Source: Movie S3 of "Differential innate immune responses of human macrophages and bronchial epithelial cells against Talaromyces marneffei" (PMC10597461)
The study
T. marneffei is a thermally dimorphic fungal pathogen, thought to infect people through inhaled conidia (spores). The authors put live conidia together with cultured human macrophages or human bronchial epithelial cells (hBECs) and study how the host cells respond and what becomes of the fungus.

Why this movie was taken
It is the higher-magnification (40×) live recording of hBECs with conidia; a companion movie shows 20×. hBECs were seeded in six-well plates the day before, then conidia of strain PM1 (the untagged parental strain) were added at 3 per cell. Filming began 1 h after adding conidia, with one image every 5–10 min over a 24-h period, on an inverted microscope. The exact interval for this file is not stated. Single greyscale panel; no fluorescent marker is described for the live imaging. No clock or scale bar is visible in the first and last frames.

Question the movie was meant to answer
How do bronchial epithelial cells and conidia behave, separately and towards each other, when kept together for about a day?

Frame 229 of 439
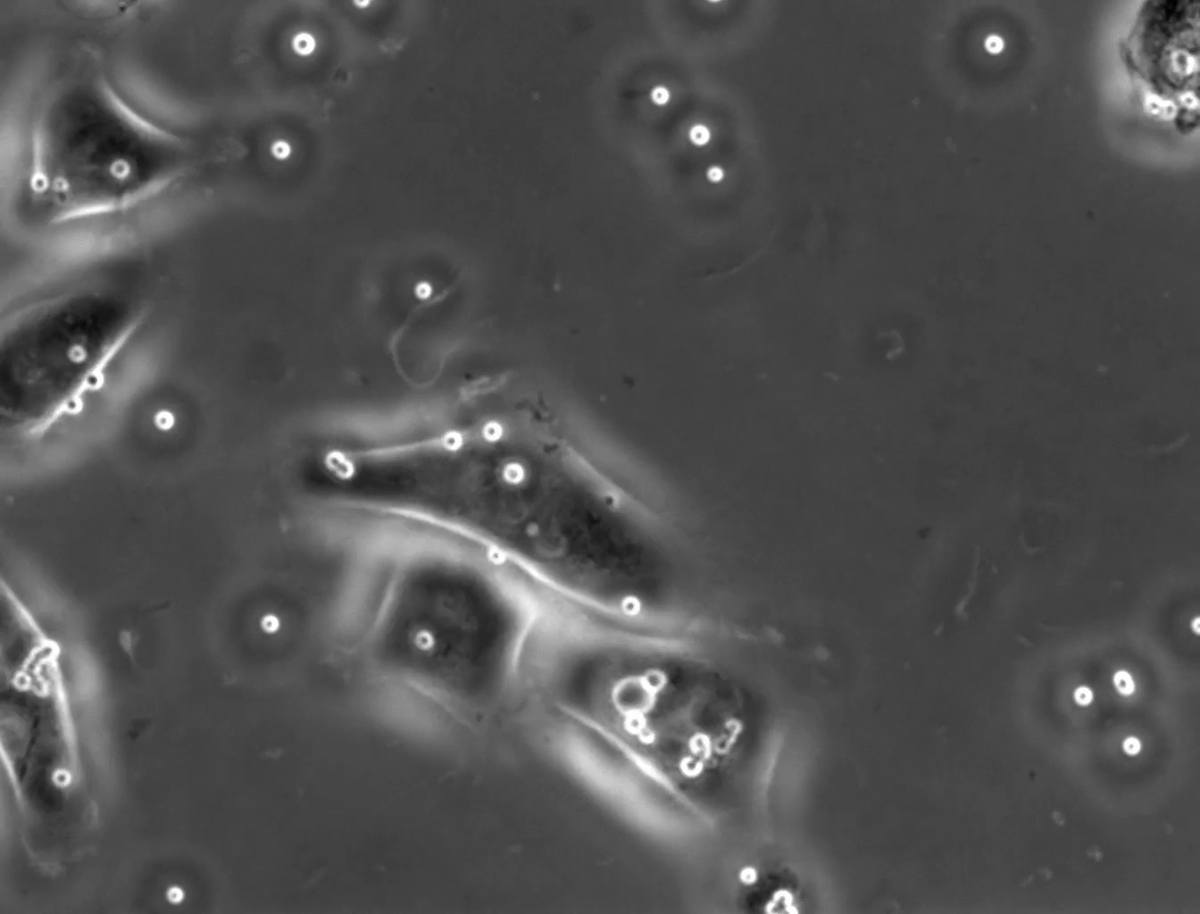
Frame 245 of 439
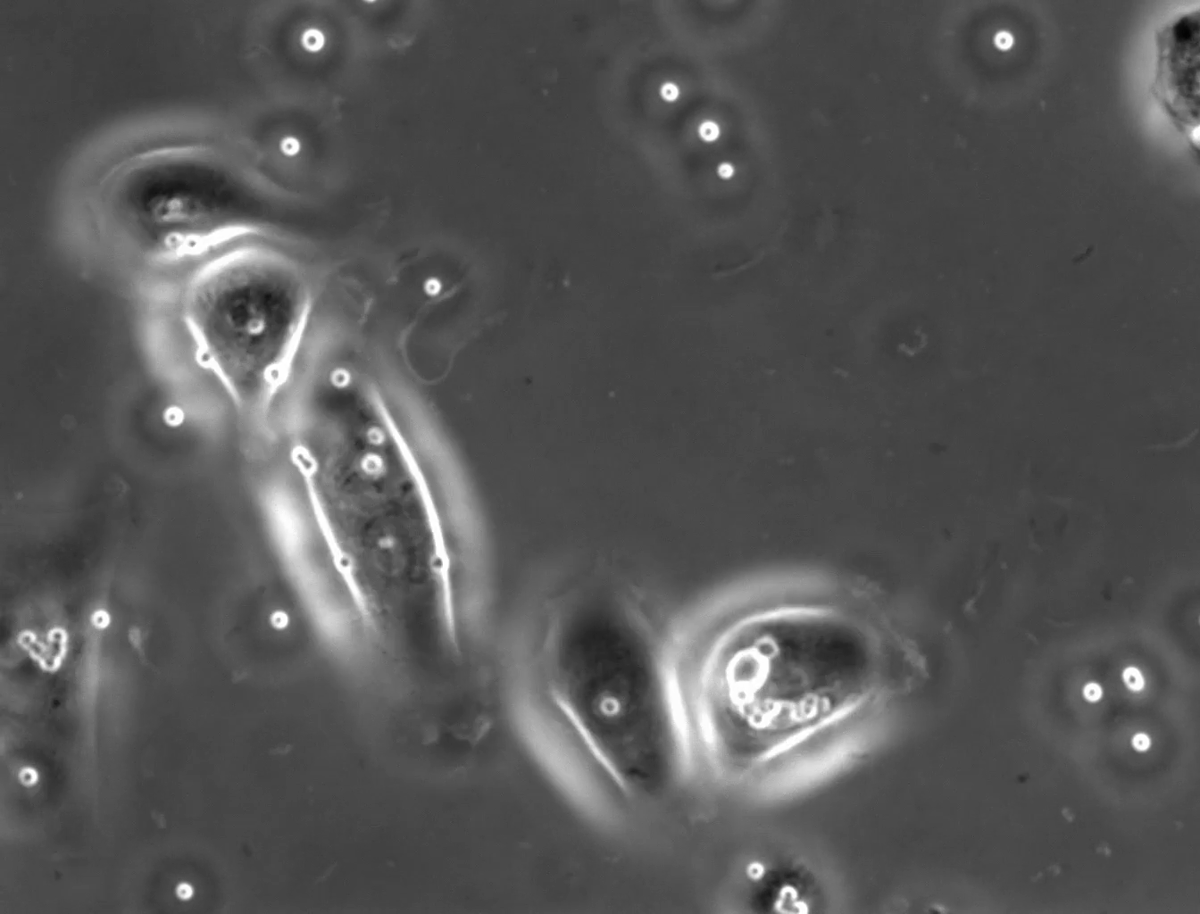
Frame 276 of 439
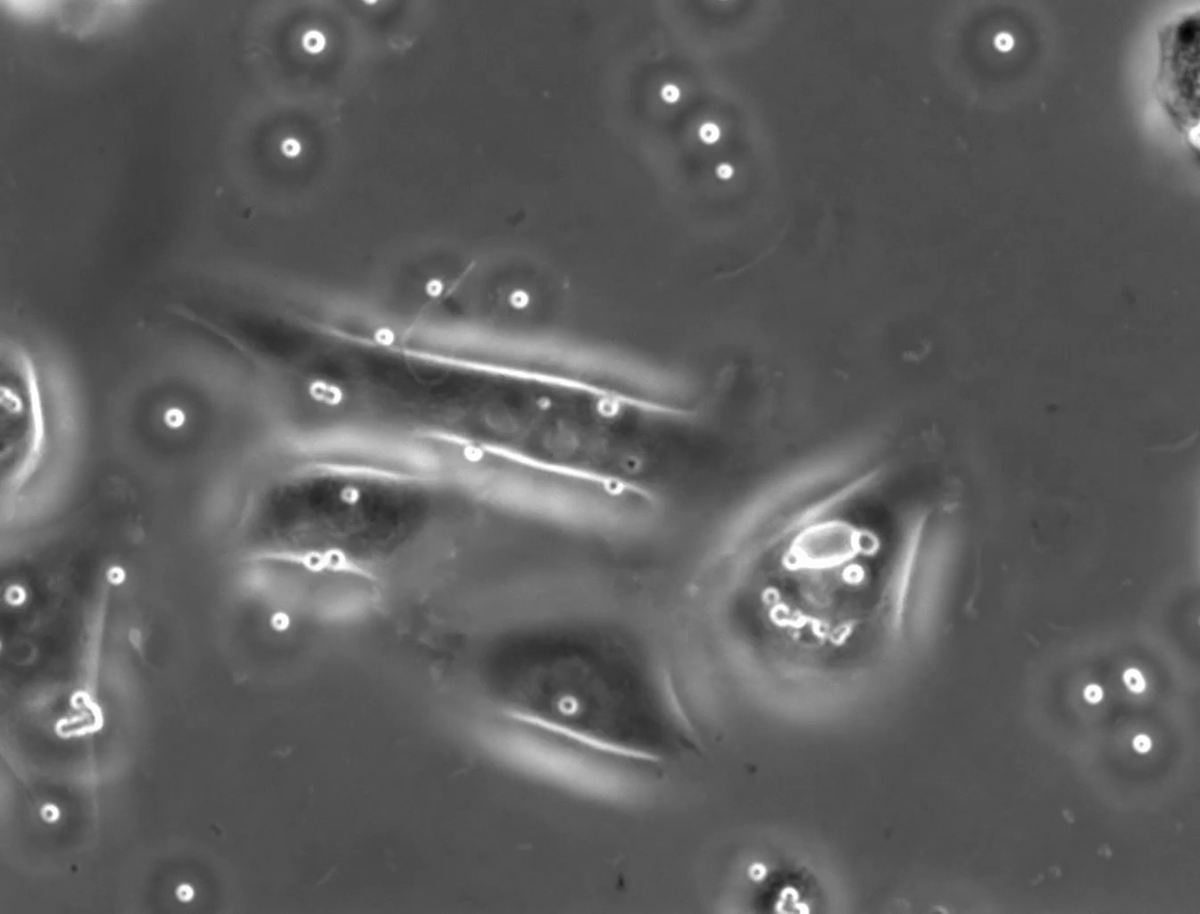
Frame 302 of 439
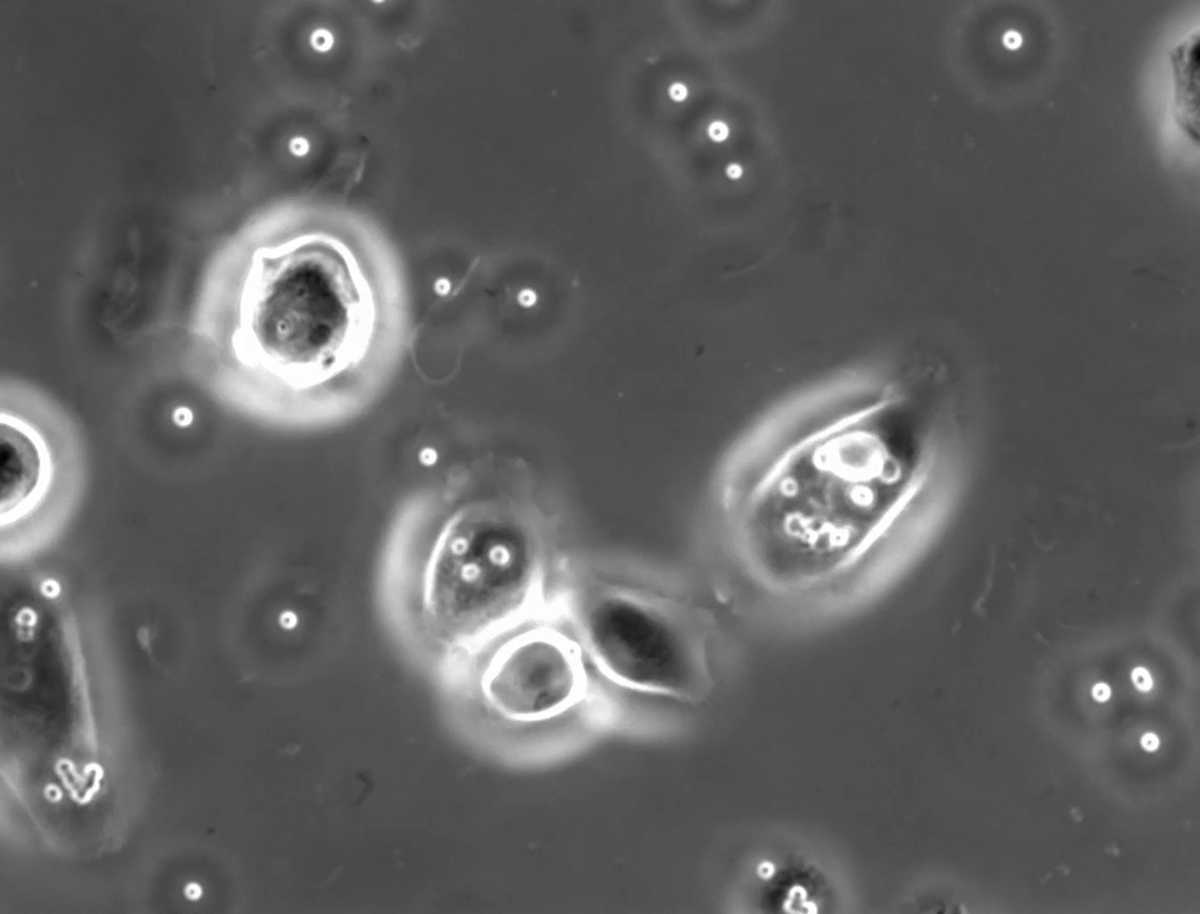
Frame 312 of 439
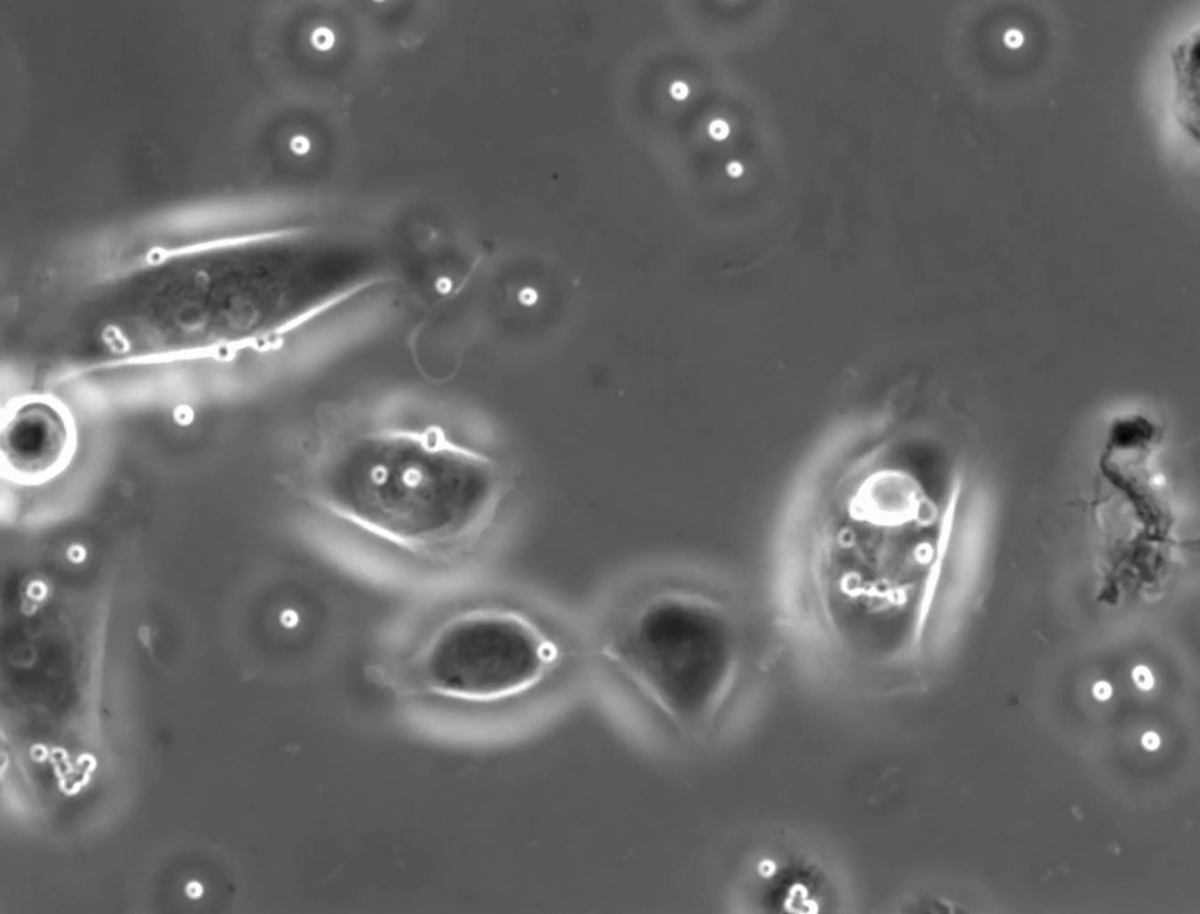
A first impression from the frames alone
A pliable, growing, phase-bright vacuole forms among the conidia, keeps spores at its rim rather than visibly inside, and seems to pass mostly to one daughter. Seen: a clear ring wider than a spore appears around 213-229, deforms with the cell, enlarges and brightens to about 312, and has conidia at its ends or rim. After division the lower daughter holds one large, very bright compartment (383-438), while the upper has only rings and a loop. Known: spacious phagosomes, macropinosomes and osmotically swollen late endosomes can look like this. Inference: tightly wrapped spores may dock around a fluid compartment, or fungal material may perturb endolysosome size or ion balance. Unequal inheritance would make one sister the carrier of the altered compartment. The background does not predict this.

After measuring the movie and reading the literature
Bright vacuole swells between two swallowed spores
In one spore-filled airway cell, a soft, fluid-looking compartment opens between two swallowed fungal spores and swells over about seven hours, and when that cell divides most of it goes to one daughter; similar bright bodies appear late beside some spore clusters in a second movie, but what causes them was not tested.

What is missing comes first. There is no membrane marker, no fluid tracer, no spore-free or bead-loaded movie, and only one division. Cause and identity are therefore inferred.

What is seen is clear in one cell. In the most heavily loaded bronchial cell of Movie S3, two conidia are joined by a faint arc and dark gap from about frame 181; by 203-206 this is a closed oval with one conidium at each end. One file frame is about 3.3 minutes (Fig. 6A agrees), so this is about 10-11 hours into filming. Over roughly seven hours its area grows about 2.1-2.5-fold and its centre brightens from 60-115 to over 200 grey levels, while free conidia change by 14-20%. It goes from round to spindle to oval within about half an hour, unlike a walled fungal cell. A third spore later overlaps the lumen, so the claim that spores are never seen inside goes too far.

At cleavage the furrow passes between the vacuole and a second, smaller bright zone at the other pole. The lower daughter then holds about 2200-3060 px of saturated compartment in most frames, dipping to 750-1400 at 396-408; the upper holds about 240-460 px and a loop. This is unequal in 1 of 1 division, and passive partition explains it.

How general is it? In Movie S2, 5 of 6 late bright bodies tracked backwards arose beside spore clusters. A random sample gave about 9 of 32 crops with a clear large body late against 2 to 4 of 32 mid-film; I scored it unblinded. Most late crops lacked one, and two other loaded cells in S3 lacked one. So this happens in some loaded cells, not as a rule. Polar spores and inheritance were not tested in S2.

The best reading is a shared phagosome or phagolysosome taking in fluid (about 60%). A swollen endosome with spores docked outside (about 30%) cannot be excluded by phase contrast, and culture stress remains possible as the cause.

The source paper shows this cell in Fig. 6A as an example of division and mentions vesicle-structures at 24 h in the Fig. S4 legend. Figs 5B, S3, S5 and S6 show conidia but no obvious bridging vacuole. The nearest precedent is single-phagosome formation biasing inheritance of Cryptococcus in macrophages (PMC2535564). What is left is a filmed case in a non-phagocyte: a new case of a known kind.

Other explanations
(1) Macropinosome or swollen late endosome with spores docked outside in their own tight phagosomes: about 30%. For: rim position, a third spore slides over it. Against: same two spores at the poles from the start. Needs a membrane marker and fluid tracer; not possible here.
(2) Culture or imaging stress as the cause of swelling (overlaps with both identities): about 25%. For: late in both movies, no filmed uninfected control. Against: S3 neighbours with 0-2 conidia stay clear (by eye, not counted), and the one uninfected still in Fig. S4 lacks bright vesicles, age and density unmatched.
(3) Swollen or germinating fungal cell: about 5% in S3 because it deforms quickly; less well excluded for S2, where deformation was not measured.
(4) Extracellular pocket or fold: about 4%. Against: stays through rounding and cleavage. No z-stack.
(5) Focus, contrast or saturation artefact: about 1-2% for growth.

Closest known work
PMC2535564 (passages opened), nearest: in macrophage-like cells with Cryptococcus, fusion into a single giant phagosome sends the cargo to one daughter, while beads divide by chance. Same: a large compartment at division and unequal inheritance, on film. Differs: macrophages, yeast, many divisions; here one epithelial cell, conidia, and both daughters keep spores.
PMC1988836 (passages opened): vacuoles up to 10-15 um grow in macrophages after yeast expulsion, not in uninfected or bead-loaded cells. Differs: here spores remain.
PMC8229978 (passages opened): A. fumigatus spores in LAMP1 phagolysosomes of airway epithelial cells. Differs: no growing spore-bridging vacuole in the passages read.
PMC6174640 (passages opened): Scedosporium conidia in vacuoles of A549, fibroblast and macrophage cells; static electron microscopy.
PMC8610251 (abstract only): lysosome enlargement on PIKfyve inhibition.
Left as new: the filmed birth and roughly two-fold growth of a vacuole between two conidia in one T. marneffei-loaded bronchial cell, with late bodies beside clusters in S2.

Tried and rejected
Threshold segmentation merged vacuole and halo; a first radial outline failed on gaps; final outlines were checked by eye. Backward tracking before frame 181 lost the cell, so how the two conidia met is unknown. One of six S2 tracks was lost. The random S2 sample was scored by me, unblinded, and includes junctions; with the doubtful early crops counted, its rise is weak. Fungal growth, focus drift and an extracellular fold were rejected for S3. Active sorting is unsupported. Not possible here: membrane or fluid markers, bead or spore-free movies.

